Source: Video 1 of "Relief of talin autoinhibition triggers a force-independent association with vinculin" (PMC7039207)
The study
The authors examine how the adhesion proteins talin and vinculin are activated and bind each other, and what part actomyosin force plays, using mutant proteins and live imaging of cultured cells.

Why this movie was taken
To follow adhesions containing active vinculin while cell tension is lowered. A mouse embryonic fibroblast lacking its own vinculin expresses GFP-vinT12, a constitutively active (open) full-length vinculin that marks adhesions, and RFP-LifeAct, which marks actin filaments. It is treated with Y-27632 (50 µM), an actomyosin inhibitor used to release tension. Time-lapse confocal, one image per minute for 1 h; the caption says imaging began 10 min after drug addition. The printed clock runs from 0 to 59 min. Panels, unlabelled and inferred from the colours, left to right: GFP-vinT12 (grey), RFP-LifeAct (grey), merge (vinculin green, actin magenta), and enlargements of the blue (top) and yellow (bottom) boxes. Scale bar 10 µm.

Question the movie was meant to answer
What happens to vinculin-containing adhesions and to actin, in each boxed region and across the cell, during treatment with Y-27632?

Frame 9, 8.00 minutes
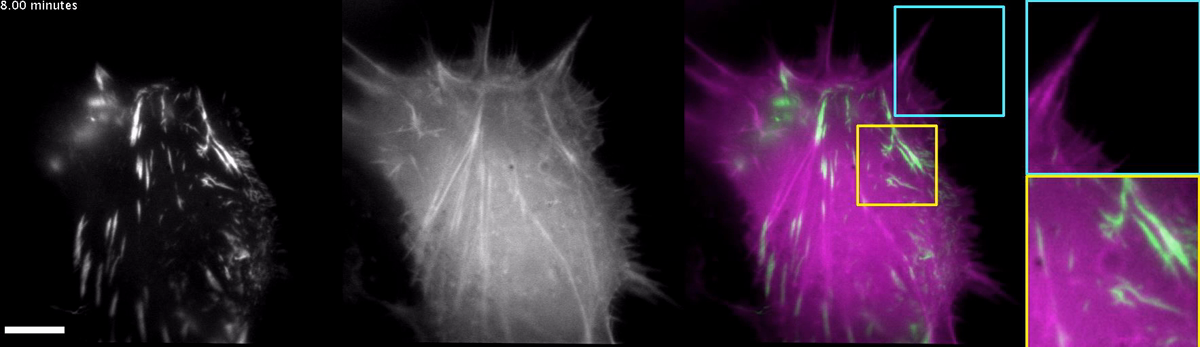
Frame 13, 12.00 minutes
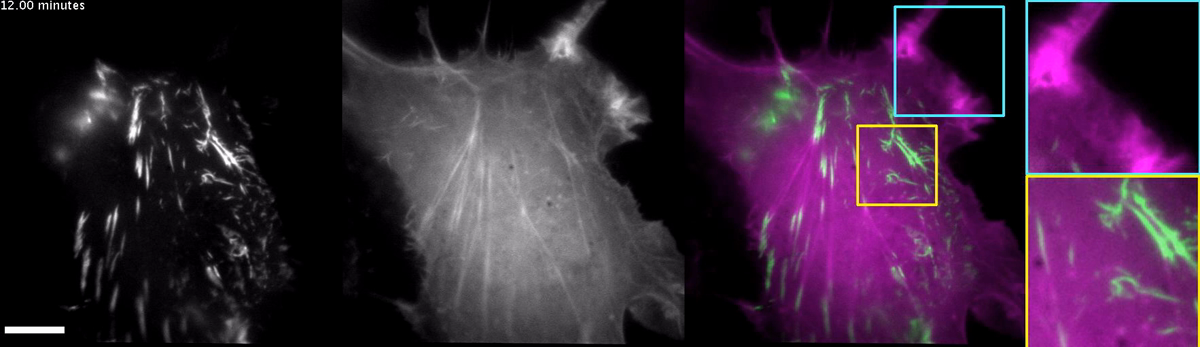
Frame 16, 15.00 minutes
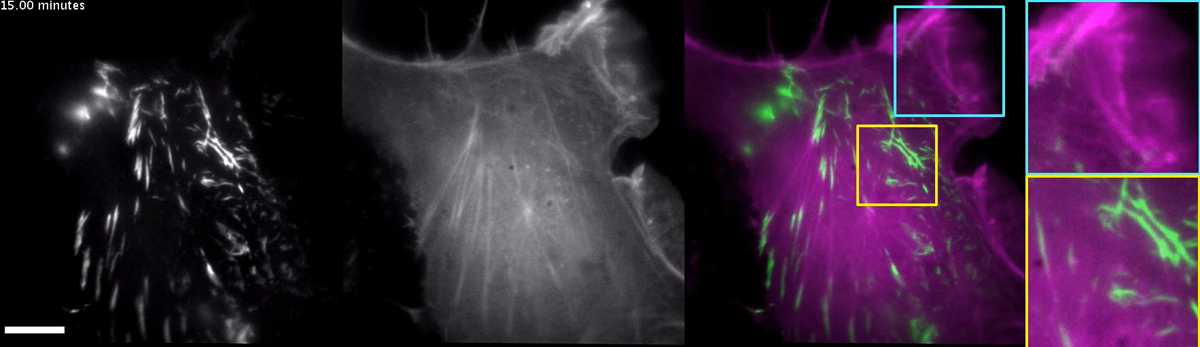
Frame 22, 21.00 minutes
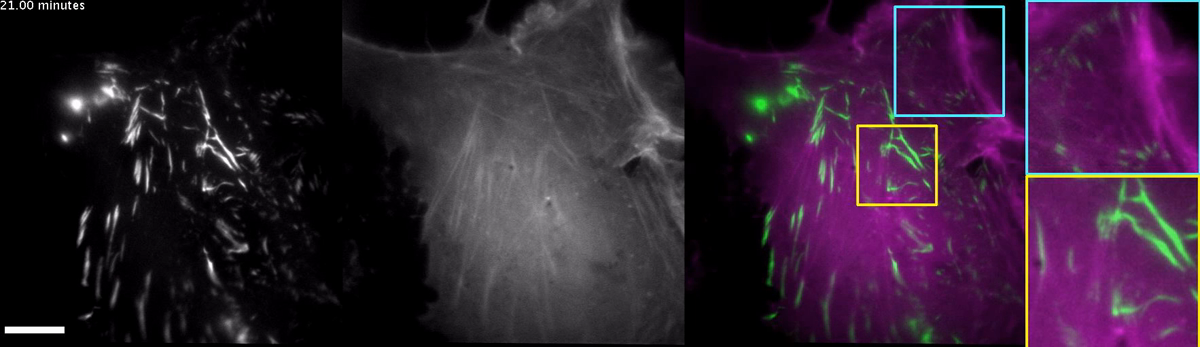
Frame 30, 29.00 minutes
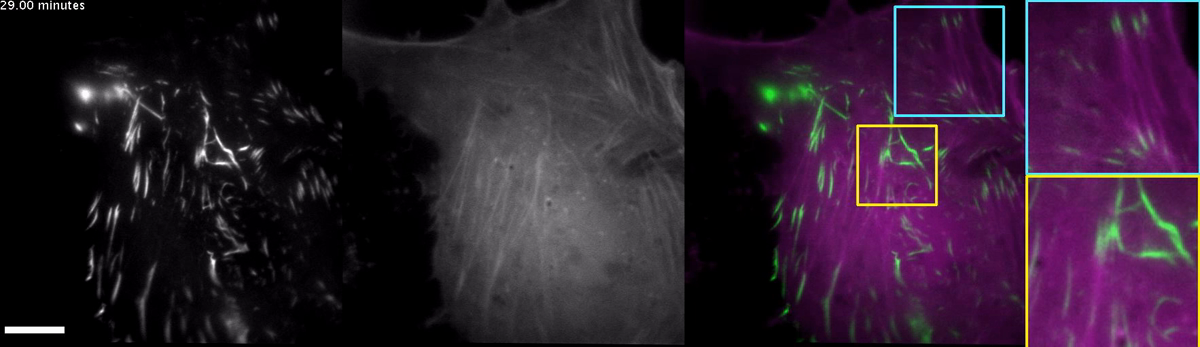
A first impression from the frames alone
Mature vinT12 adhesions join, hinge, fold and partly reopen as one connected flexible structure. Seen: separate straight adhesions become linked by about 8 min. One strand then hinges away from its partner while their outer ends stay joined. The outline opens at about 33 min, folds into a zigzag, then loosens slightly after 45 min. Vinculin stays continuous through most of this. Known: relaxed adhesions usually shrink or disassemble in place, and sideways bending of micrometre-long plaques is not their usual fate. Inference: open vinculin may crosslink talin and actin into a cohesive strip that has partly let go of the matrix and can be moved by weak flow, slack or thermal forces. Partial reopening argues against simple one-way collapse. Alternatives are local sliding of integrin-bound adhesions, piecewise turnover that mimics bending, or strips lifted off the substrate.

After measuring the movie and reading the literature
Vinculin adhesions fold while one end stays fixed
In one cell given a drug meant to relax it, three long adhesions carrying always-active vinculin bent or folded because their inner ends moved while their outer ends stayed put; the paper already reports the bending, and what moves the inner ends is untested.

Untested first: nothing here measures actin speed, force, integrin or distance from the glass, and no wild-type or drug-free movie of this cell type is supplied. Cause is therefore inference, from one cell.

The main observation is real. In a vinculin-null fibroblast with always-open vinculin, straight streaks touch a branched neighbour by frames 7-10, one strand swings away from frame 22 and another kinks from about frame 28. The outer strand's end-to-end distance falls from 41-44 to 23 pixels while guided tracing gives a contour of 35-46 pixels and no gap. An automatic tracing that cuts corners instead showed shortening from 47 to 33, so some loss of length is possible. Partial reopening is not confirmed for the fold, which holds to the end; only the inner strand straightens. Nor are the outer ends joined throughout.

I compared four deforming adhesions. In three, the inner end moves and the outer end moves much less: the outer strand's tip stays put while the junction on a neighbouring rod travels 31 pixels, and the lower hooked strand's inner end moves 21 pixels while its outer end is still. The rod moves as a body at about one pixel per minute. Strand top and rod junction move 14 and 13 pixels together in frames 30-39. I infer that material gliding along a new actin bundle carries the inner ends and bends these strips, about 60% likely.

Three findings limit that. The matched movement ends at frame 48 although the rod continues. The fourth adhesion, short and isolated, turns about 110 degrees without a visible rod. Another adhesion column drifts slowly the same way. Regional actin reorganisation is thus a serious rival. Turnover that mimics bending is less likely but open: talin is stable for three minutes under the drug (Fig. S4C), yet it exchanges over five minutes at vinT12 adhesions without it (Fig. S1D).

The source paper already reports the phenomenon: its text says the adhesions bend and buckle without disassembly, the caption assigns the yellow box to it, and Fig. 5D shows this structure to +35 minutes. Stabilisation by active vinculin was known, and integrin gliding is the described origin of fibrillar adhesions. What remains is the fixed-outer, moving-inner geometry and the lasting fold.

Cautions: frame 42 contains a stage jump; figure and caption disagree on drug timing, and scale bars differ about 1.5-fold by eye. Verdict: a known result of this paper with a small descriptive refinement.

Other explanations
1. General actin reorganisation and slack turning all adhesions in this region (the source speaks of lack of tension), about 25%. For: isolated adhesion turns without a rod; left column drifts; original diagonal fibre fades. Against: fixed tip and oblong lie within about 25 px of moving parts; motion is directional for 30 min.
2. Piecewise turnover mimicking bending, about 12%. For: no marks on strands; without drug, talin at vinT12 adhesions falls to about 0.4 in 300 s (Fig S1D); contour drop in a check. Against: under Y-27632 talin keeps about 88% at 180 s (Fig S4C; different cells, short); continuous motion and preserved bands in the rod.
3. Strip lifted off or folded in z, about 3%: single plane, not testable; strands remain sharp.
4. Stage drift or processing: rejected except frame 42; fixed fiducials stay put.

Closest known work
Nearest: PMC7039207 (source, opened): same cell, same bending and buckling. Left as new: fixed outer/moving inner ends (3 of 4 adhesions examined) and a lasting fold.
PMC3580286 (passages read): vinT12, vin880, vin258 keep FAs in Y-27632, blebbistatin or cytochalasin D, needing talin binding; wild-type vinculin leaves. No folding in the passages read; movies not seen.
PMC4686655 (passages read): vinT12 slows talin turnover and stabilises FAs in Y-27632; no shape dynamics found.
PMC9462884 (passages read): fibrillar adhesions develop by myosin II-dependent gliding of integrin, close to the gliding rod; no folded strips found.
PMC3767655 (passages read): Y-27632 causes actin disarray and stepwise FA disassembly; no bending found by keyword.
PMC7682986 (passages read): activated vinculin makes flexible actin bundles that buckle in vitro.
PMC5201009 (passages read): hyperactive fly vinculin; not shape.

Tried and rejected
Two-point minimal paths cut corners and misrouted; retaken with waypoints, and their contrary contour drop is reported. Whole-image registration was contaminated by moving adhesions and failed near frame 9. Half-cell curvature: no rise, inconclusive. Lower-left control kymograph left its line, discarded. LifeAct kymograph too weak. Manual waypoints show the strand top moving on after frame 48; the template track does not, and I rely on the track. The idea that rod motion explains all bending was rejected by the isolated rotating adhesion; its later track (after about frame 43) merges with a neighbour and is not used. Video 2 is not a control.

